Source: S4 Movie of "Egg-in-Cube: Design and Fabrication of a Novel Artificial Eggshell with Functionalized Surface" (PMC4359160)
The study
The authors build a transparent 40-mm cubic artificial eggshell from a rigid polycarbonate frame and six thin oxygen-permeable PDMS (silicone) membranes. The contents of 3-day-incubated fertilized chicken eggs are transferred into it, the cube is sealed, and the embryos are cultured at 39°C and 80% humidity, to be watched and manipulated from several directions.

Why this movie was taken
To look through a lateral (side) face of the cube at the extra-embryonic blood vessels lying against the membrane, on day 7. The accompanying text concerns cubes with 0.3-mm-thick membranes, but the caption does not give the thickness. No stain or fluorescent marker is mentioned, so colours should be natural. The file opens with a title card and ends with a laboratory logo; these are not data. Magnification, scale, camera, playback speed and any changes of view are not stated.

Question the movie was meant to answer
What can be seen of the vessels and their contents through the side wall of the cube, and does anything change over time?

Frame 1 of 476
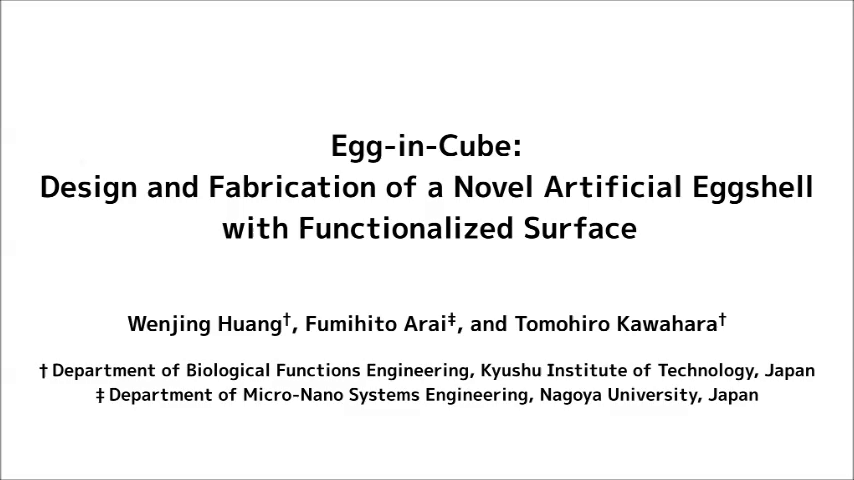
A day-7 chick embryo depends on blood vessels that lie outside its body. Vitelline arteries and veins spread over the yolk sac, whose endoderm takes up yolk nutrients and passes them to the blood. The allantois is also expanding and fusing with the chorion to form the chorioallantoic membrane, the main respiratory surface, which in an intact egg lies against the shell membranes and exchanges oxygen and carbon dioxide through the shell pores. In both beds the embryonic heart drives blood out through arteries and capillaries and back through veins, and nucleated red cells carry the oxygen. Their haemoglobin should supply the contrast here, since no label is mentioned.

In the cube, oxygen-permeable PDMS replaces the porous shell, so vessels lying against a side wall are probably well placed for gas exchange as well as for viewing. The movie can test whether they are perfused: moving blood would show that the heart is pumping, and rhythmic surges shared by separate vessels would point to the heartbeat. Surges alone would not separate artery from vein; that needs the direction of flow at branch points. Vessel growth or remodelling would need a longer record than a short real-time clip, and the playback speed is not given.

The opening frame is only the title card, so it does not yet show the embryo's condition, its vessels or any flow.

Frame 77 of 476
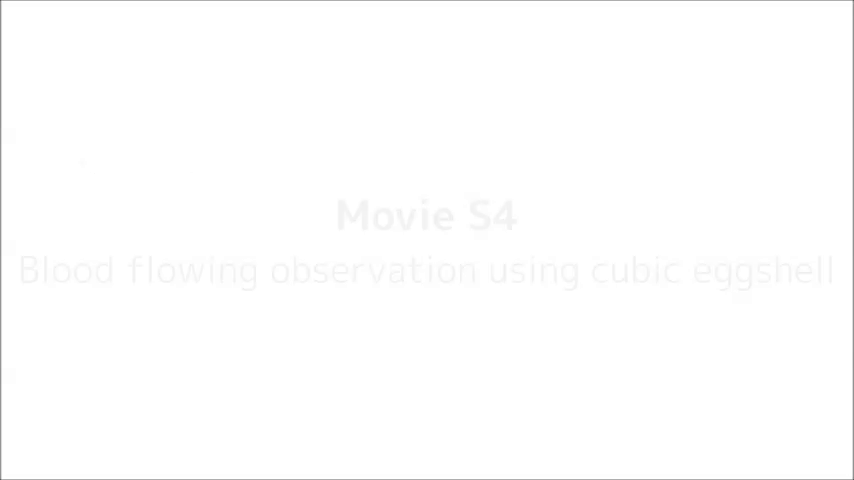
The embryo and its vessels are still out of view, so nothing can yet be said about its heartbeat, perfusion or vessel growth. A second title, only beginning to fade in, reads "Blood flowing observation using cubic eggshell", which tells us the authors present the coming footage as a record of circulation, but the claim still has to be checked against the vessels themselves.

That narrows what to look for. If blood is flowing, the red cells or small unevennesses in their density should shift along a vessel whose walls stay in place, whereas movement of the embryo or its membranes would carry walls and contents together. Converging or diverging streams at branch points would help separate veins from arteries. Flow would show that the heart is still driving the extra-embryonic circuit about four days after transfer to the cube, though it would not by itself measure how well oxygen crosses the PDMS.

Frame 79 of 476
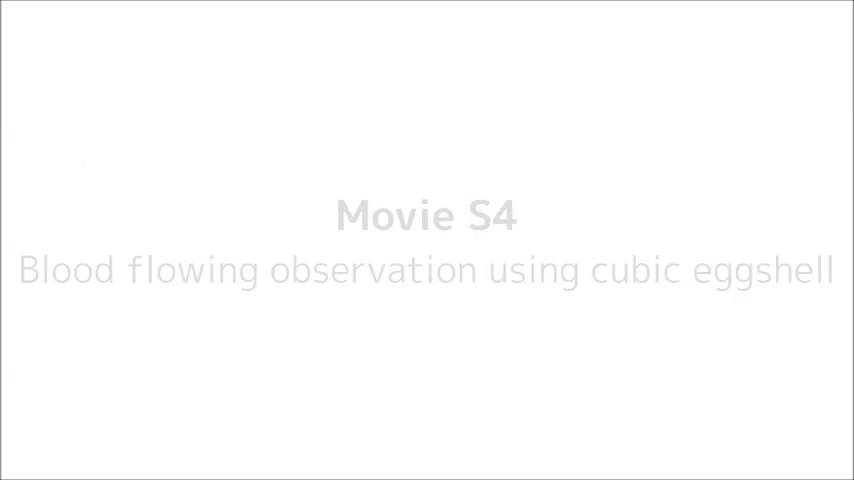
The embryo and its extra-embryonic vessels remain out of view, so these frames carry no evidence about heartbeat, perfusion or vessel growth. Only the title changes, becoming steadily darker as it fades in. That brightness change is an editing transition and says nothing about blood or tissue. Whether red cells are moving through the vessels against the side wall is still an open question.

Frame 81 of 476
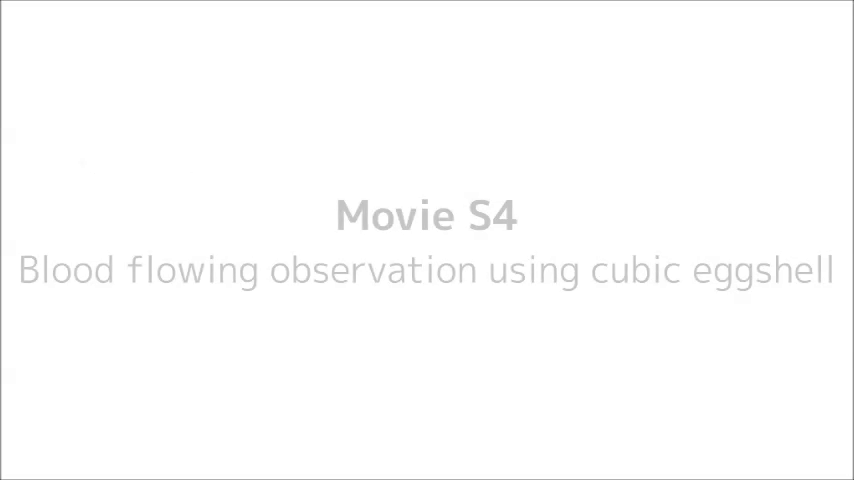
The embryo, its vessels and its blood are still not in view, so this interval adds nothing about heartbeat, perfusion or vessel growth. Only the title card changes, its lettering continuing to darken as it fades in, which is editing rather than biology. The circulation itself therefore remains untested: the authors' words announce flowing blood, but red cells moving along vessels whose walls stay in place have yet to be shown.

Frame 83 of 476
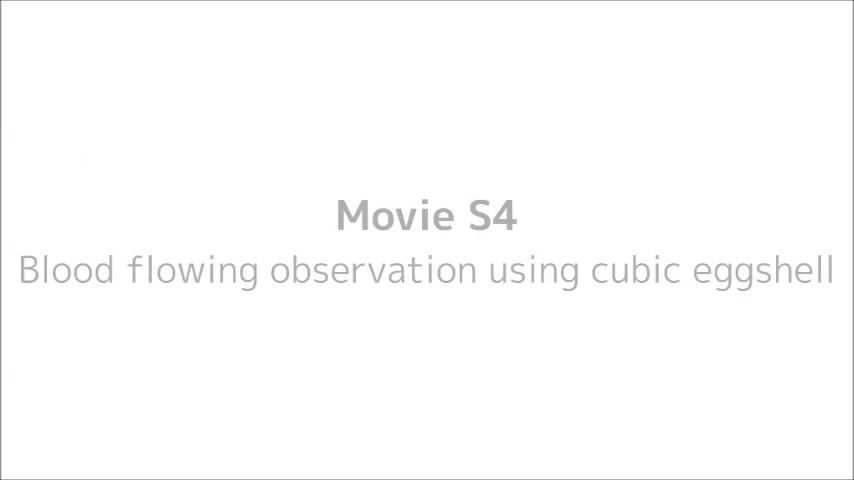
The embryo's circulation is still out of view, so this interval gives no new evidence on heartbeat, perfusion or the state of the extra-embryonic vessels. Only the title lettering changes, darkening a little further as it continues to fade in, and that is editing rather than a change in blood or tissue. Whether red cells are moving through the vessels against the side wall stays open until the vessels themselves appear.

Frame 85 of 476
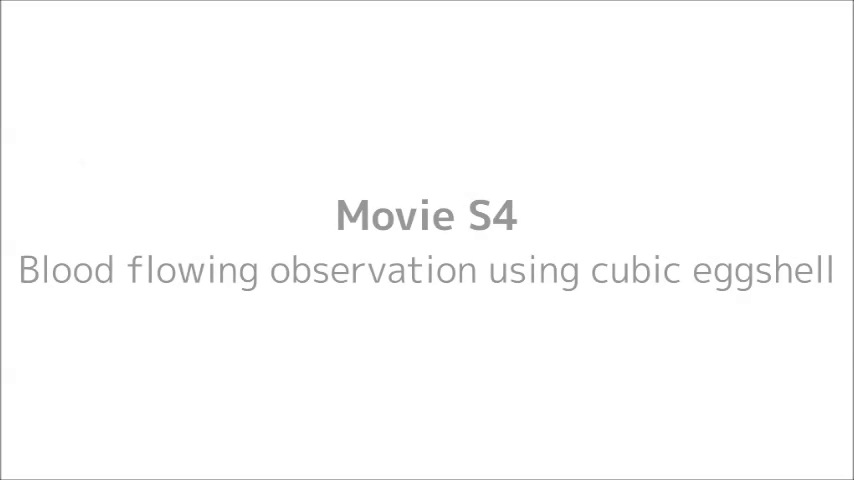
The embryo's heart, vessels and blood are still not shown, so this interval neither supports nor weakens the idea that the extra-embryonic circulation is being perfused inside the cube. The title lettering simply darkens further as its fade-in continues, an editing effect with no counterpart in haemoglobin content, blood volume or oxygenation. The evidence needed is unchanged: red cells shifting along vessels whose walls hold still against the side membrane.

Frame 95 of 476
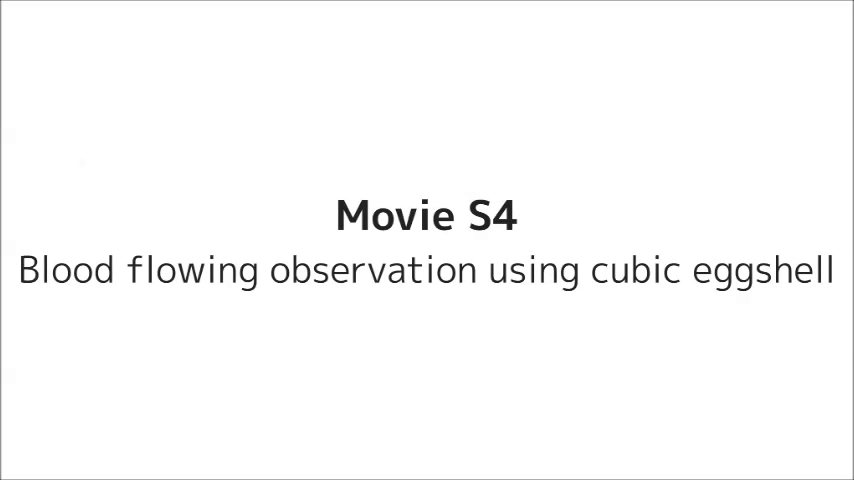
The embryo and its extra-embryonic vessels are still out of view, so this interval says nothing about whether the heart is pumping or blood is moving inside the cube. Only the title has changed, its lettering now nearly full strength, which is editing and carries no information about haemoglobin, blood volume or oxygenation. Perfusion of the vessels against the side membrane therefore remains the authors' stated subject rather than something the movie has yet shown.

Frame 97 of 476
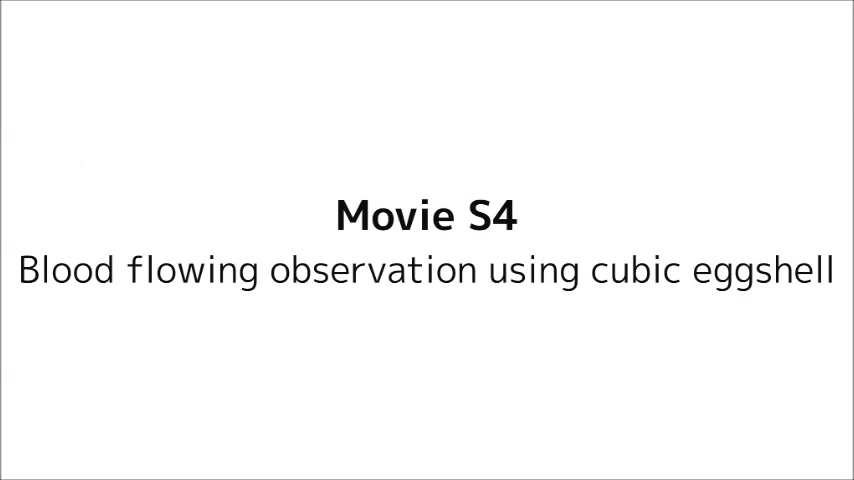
The embryo and its extra-embryonic circulation are still out of view, so this interval tells us nothing new about heartbeat, perfusion or the vessels against the side membrane. Only the title lettering changes, reaching almost full darkness as its fade-in nears completion, which is an editing effect and not a change in blood or tissue. Whether red cells are moving through those vessels on day 7 remains untested until the footage itself begins.

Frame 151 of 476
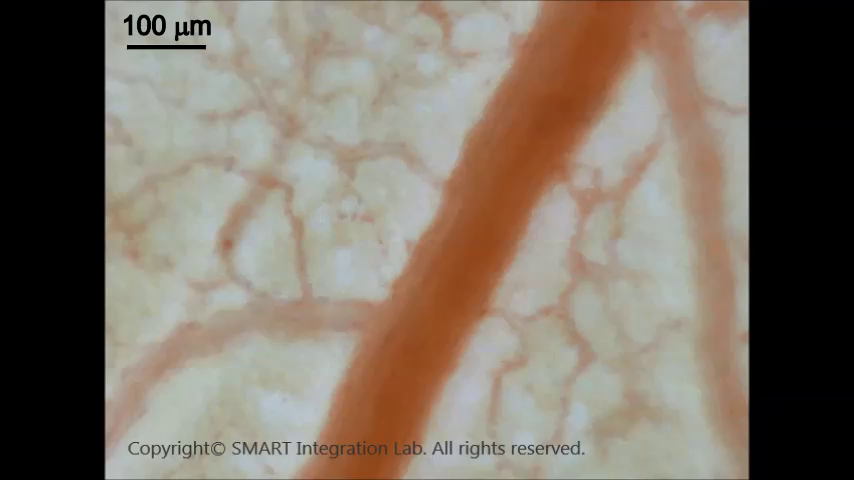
The extra-embryonic circulation is now in view against the side wall, and on day 7 it has a clear hierarchy. A trunk roughly 110-115 µm wide by the scale bar lies beside branches about 40-55 µm wide and an irregular mesh of much finer vessels, some only about 15-20 µm across. A few large vessels carry blood in bulk, while the thin ones offer the surface and short diffusion distances needed for exchange. Haemoglobin probably makes the contrast: the trunk is darkest because light crosses a deeper column of red cells, so its density alone does not indicate poor oxygenation.

Blood fills vessels of every size, with no obvious leakage around them. Faint lengthwise streaks in the trunk would fit red cells aligned in laminar flow, but a single view cannot show movement, or whether the trunk is artery or vein. The pale, mottled background could be yolk sac, though chorioallantoic membrane is also possible.

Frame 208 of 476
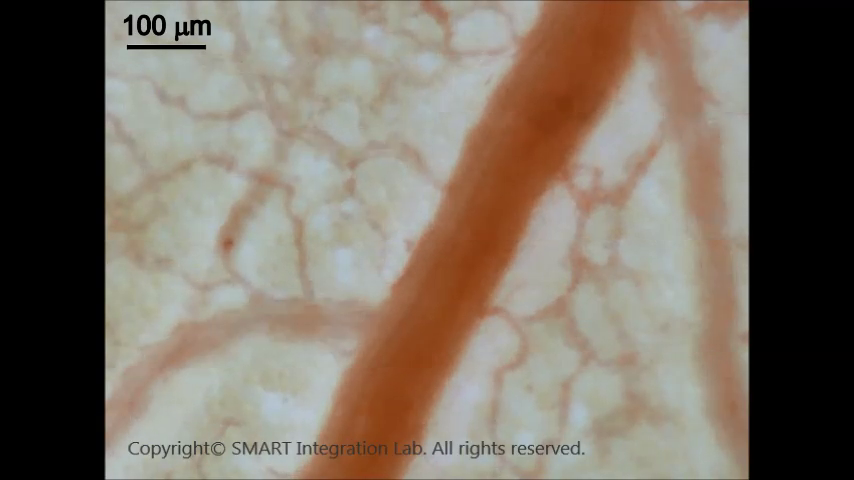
Blood is flowing through this network and draining toward the trunk: its density patterns travel along vessels whose walls stay put. Red cells move through the fine channels at about 2.5-5 µm per frame, and a wider arched channel delivers them to the trunk's left edge at about 11 µm per frame. The left side branch collects fine channels and carries their blood into the trunk at roughly 30 µm per frame. The trunk's own streaks move past that junction toward the end where the right side branch, flowing the same way, closes in on it. Streams converging from fine to large mark a venous tree, so by flow the trunk is a collecting vein.

The small cluster of red flecks beside the trunk does not simply vanish; its cells move on along a faint route to the trunk's edge. In the mesh right of the trunk, blood arriving by one fine vessel divides, part going to the trunk and part to the right side branch.

A dark patch in the upper trunk and a dark spot in one small vessel stay in place. Red cells stream from that spot down a narrow segment into the left side branch, so a full plug is unlikely; the lumen probably turns there in depth. The trunk keeps its width, and nothing has grown or remodelled.

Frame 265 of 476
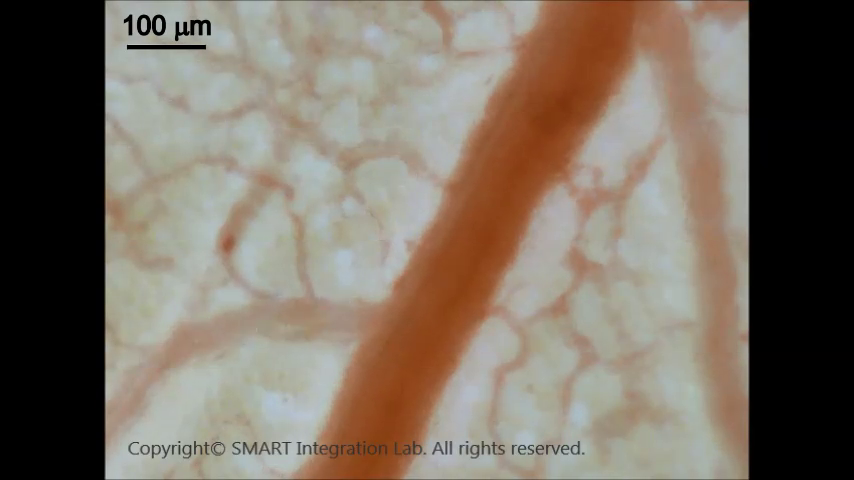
Red cells are passing through the finest vessels intermittently, in ones or small groups, while the larger vessels stay continuously filled. The clearest case is the faint capillary route just left of the trunk: red flecks travel along it toward the trunk at about 2.5 µm per frame, at times strung out in a thin line, and drain into its edge. The flecks seen there are therefore cells in transit, not a leak or a lost vessel. Short dense patches likewise pass through the upper mesh without any change in its layout. In other microvascular beds, uneven splitting of red cells and plasma at branch points produces such patchy filling, and it is a likely cause here.

The flow also has a beat. In separate channels its speed rises and falls together by roughly 10-15%, about every 8.6 frames since the vessels came into view. A shared rhythm in separate vessels is best explained by the heartbeat carried through to the venous side. Chick hearts average about 150 beats per minute on day 4 and 222 on day 10 (PMC6891743), so one beat per 8.6 frames would fit real-time playback at about 20-30 frames per second, though the speed is not stated.

The narrow segment beyond the dark spot keeps carrying cells into the left side branch, favouring a lumen turning in depth over a plug. The trunk and side branches keep their widths and directions of flow, and no vessel has grown or regressed.

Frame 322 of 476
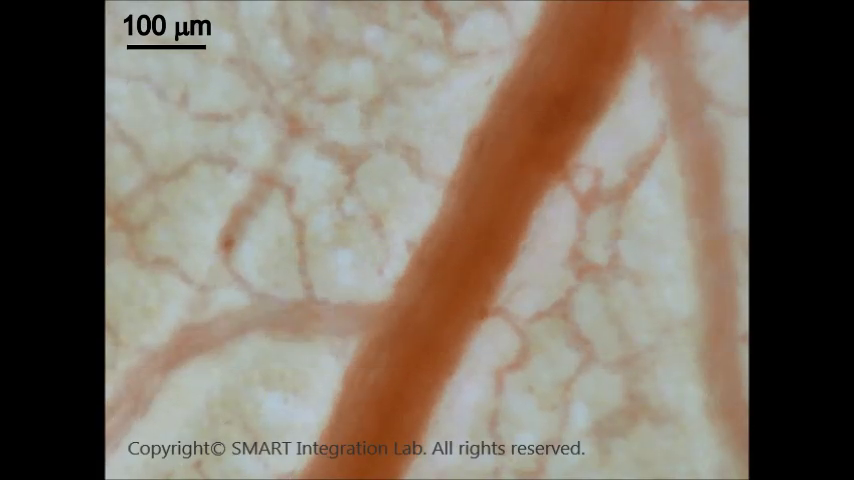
Red cells are now probably passing in single file or very small groups through the fine vessel that runs from near the top of the small dark-spotted vessel down to the left side branch. Its fairly even filling breaks up for a time into a row of separate red beads with pale gaps, and the beads move steadily toward the branch at about 4 µm per frame. The beads are roughly 10-20 µm long, which fits single nucleated red cells or very small groups, and the more distinct ones lie about 30-50 µm apart with plasma between. Such close contact with the wall would favour exchange, though oxygen transfer is not measured here.

Farther left, a dense column of red cells advances along a faint route toward the same branch at about 2.5 µm per frame, pushing a pale, plasma-rich gap ahead of it, so the route gains a nearly continuous thread where it had ended in a short patch. It was an existing channel being refilled, since growth would not move along it like this. Elsewhere in the upper mesh some segments pale while a junction darkens, so filling is being redistributed rather than rising everywhere.

The dark spot and the trunk's width persist, and blood still converges on the trunk.

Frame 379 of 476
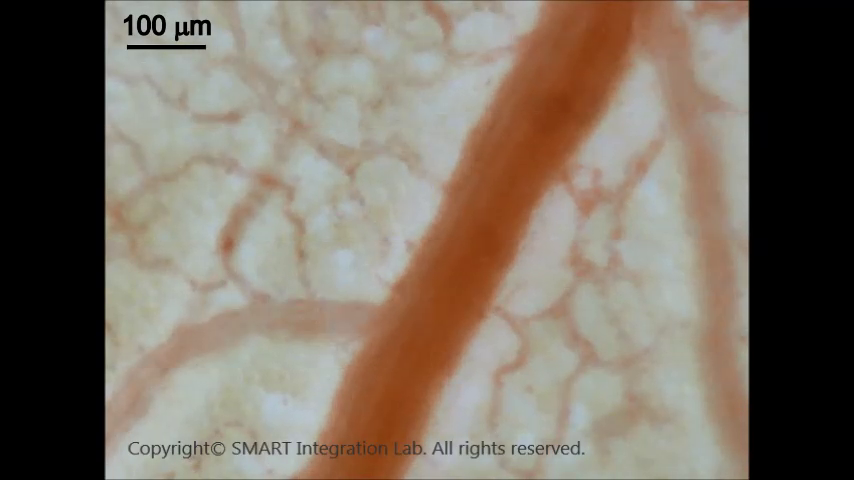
Red cells keep reaching the fine mesh in unevenly spaced columns, and the same channels fill and empty as these columns travel toward the veins. In the upper left mesh, one segment lengthens from a short patch into a continuous thread, then ends as a short patch again. On the faint route toward the left side branch, the dense column reaches the junction and a paler stretch follows it. These are existing, plasma-filled channels carrying a varying load, not new sprouts.

The fine vessel running from the upper end of the small dark-spotted vessel to the side branch first carries a thin, even column, then breaks into beads with its lower end nearly empty. That empty stretch is a long plasma gap moving down the vessel at the same pace as the beads, so red-cell supply there is uneven while flow continues. A dense fleck in the mesh nearer the trunk lingers briefly, creeps along its channel and disappears, perhaps a clump slowed at a bend or junction.

The speed of flow in separate channels still rises and falls together about every 8.6-8.8 frames, which supports a steady heartbeat. The dark spot stays put while cells leave it, favouring a turn in depth, and the trunk's walls do not visibly pulse.

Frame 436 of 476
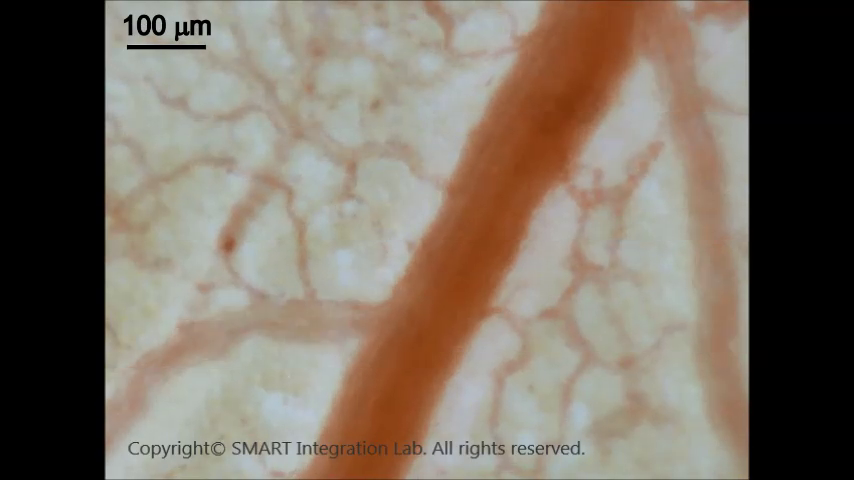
Red cells are refilling the fine channels left of the trunk, and they do so in the direction of a draining bed. The arched vessel that meets the trunk's left edge goes from a faint, broken trace to a nearly continuous column, then pales again, as blood runs along it into the trunk at about 10 µm per frame. From that arch, a short stem darkens first, and small beads then appear farther along the faint capillary route toward the trunk; a similar but shorter pulse follows later. This order, with the converging streams already seen in both side branches, identifies the trunk as a collecting vein by its flow. Molecular vein identity is not shown.

The fine vessel that had been nearly empty at its lower end now carries red cells all the way to the left side branch, because the plasma gap has passed on into the branch. Right of the trunk, a short capillary draining to the right side branch breaks into separate beads while another route to the same branch gains a thin thread.

The dark spot persists, and the larger vessels keep their widths without visible wall pulsation, growth or regression. The finer channels still speed up and slow down together about every 8.6 frames.

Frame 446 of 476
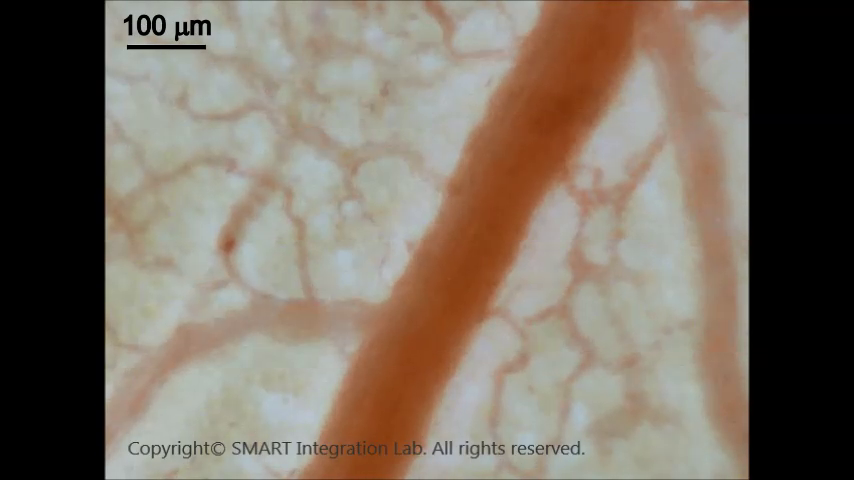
Red cells keep being redistributed among the fine channels while the vessel layout and the direction of drainage hold. Right of the trunk, the short capillary that had broken into beads now carries a more continuous column reaching the right side branch, whereas a thin thread lower in that mesh, which drains to the same branch, fades to scattered flecks. Such opposite changes again suggest uneven splitting of cells and plasma at junctions rather than a general rise in flow.

The fine vessel to the left side branch stays filled to its lower end, and a denser patch repeatedly appears in the branch near their junction. Since flow in that vessel runs into the branch, this is probably red cells arriving from the mesh, as expected of a collecting venule, although a deeper vessel could add to it.

The arch pales and refills unevenly while its blood still runs into the trunk, and the flecks on the faint capillary route also keep moving that way. The dark spot persists, and the large vessels neither visibly change width nor remodel.

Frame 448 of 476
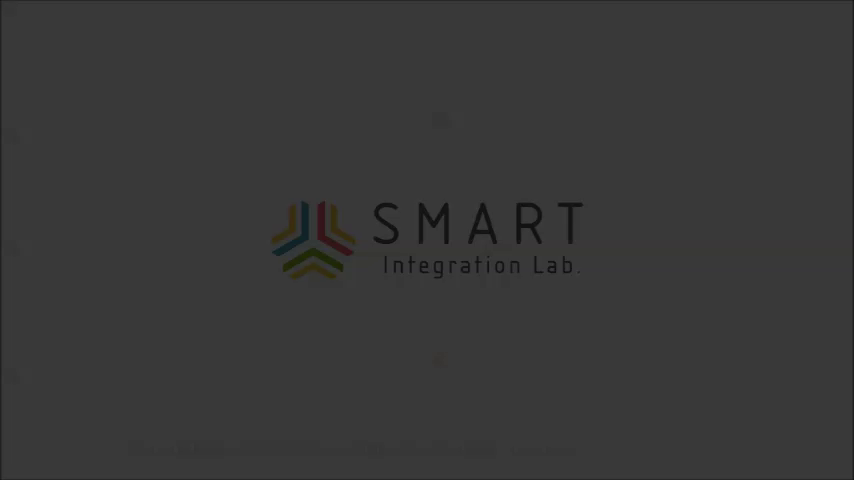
The embryo's circulation has left view: the record of the vessels ends here and a laboratory logo fades in, so the sudden loss of vessels and blood is an editing cut, not a stop in flow or a loss of haemoglobin.

What the footage leaves standing is that, on day 7, blood was flowing through the bed against the side wall. Fine channels drained into the side branches and trunk, which makes the trunk a collecting vein by flow, and dense columns and plasma gaps travelled through existing channels. Their speed rose and fell together about every 8.6 frames, best explained by a regular heartbeat about four days after transfer to the cube, although the heart itself was never seen. The side wall is clear enough to show small beads that are probably single red cells or very small groups.

Flow speed in real time, yolk sac or chorioallantoic origin, molecular artery-vein identity and oxygen transfer through the PDMS all remain undetermined. No growth or remodelling was visible, but so short a clip could hardly have shown it.

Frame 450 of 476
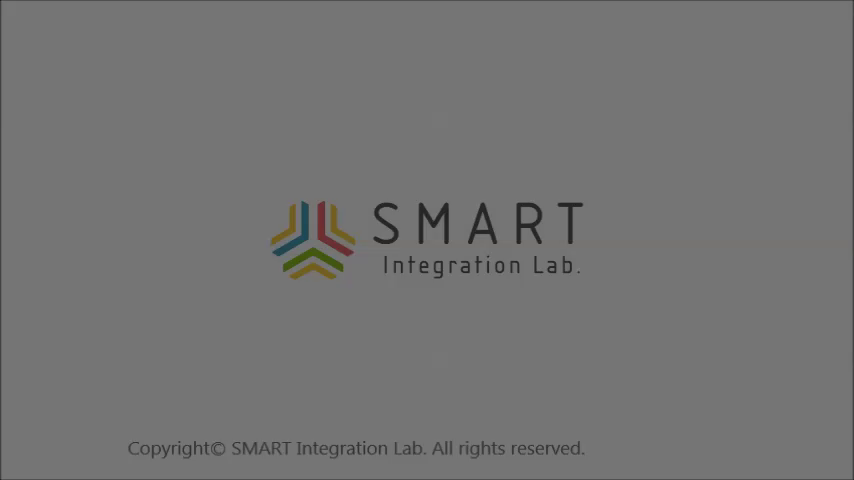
The embryo's vessels and blood stay out of view, so this interval adds nothing about heartbeat, perfusion or vessel growth. Only the closing card brightens behind its laboratory logo and copyright line, which is editing and has no counterpart in haemoglobin content or blood volume.

The conclusions therefore rest on the vessel footage already seen: red cells flowed from the fine mesh into the side branches and trunk, in a rhythm best explained by a beating heart on day 7. Membrane of origin, real-time flow speed and oxygen transfer through the PDMS remain undetermined.

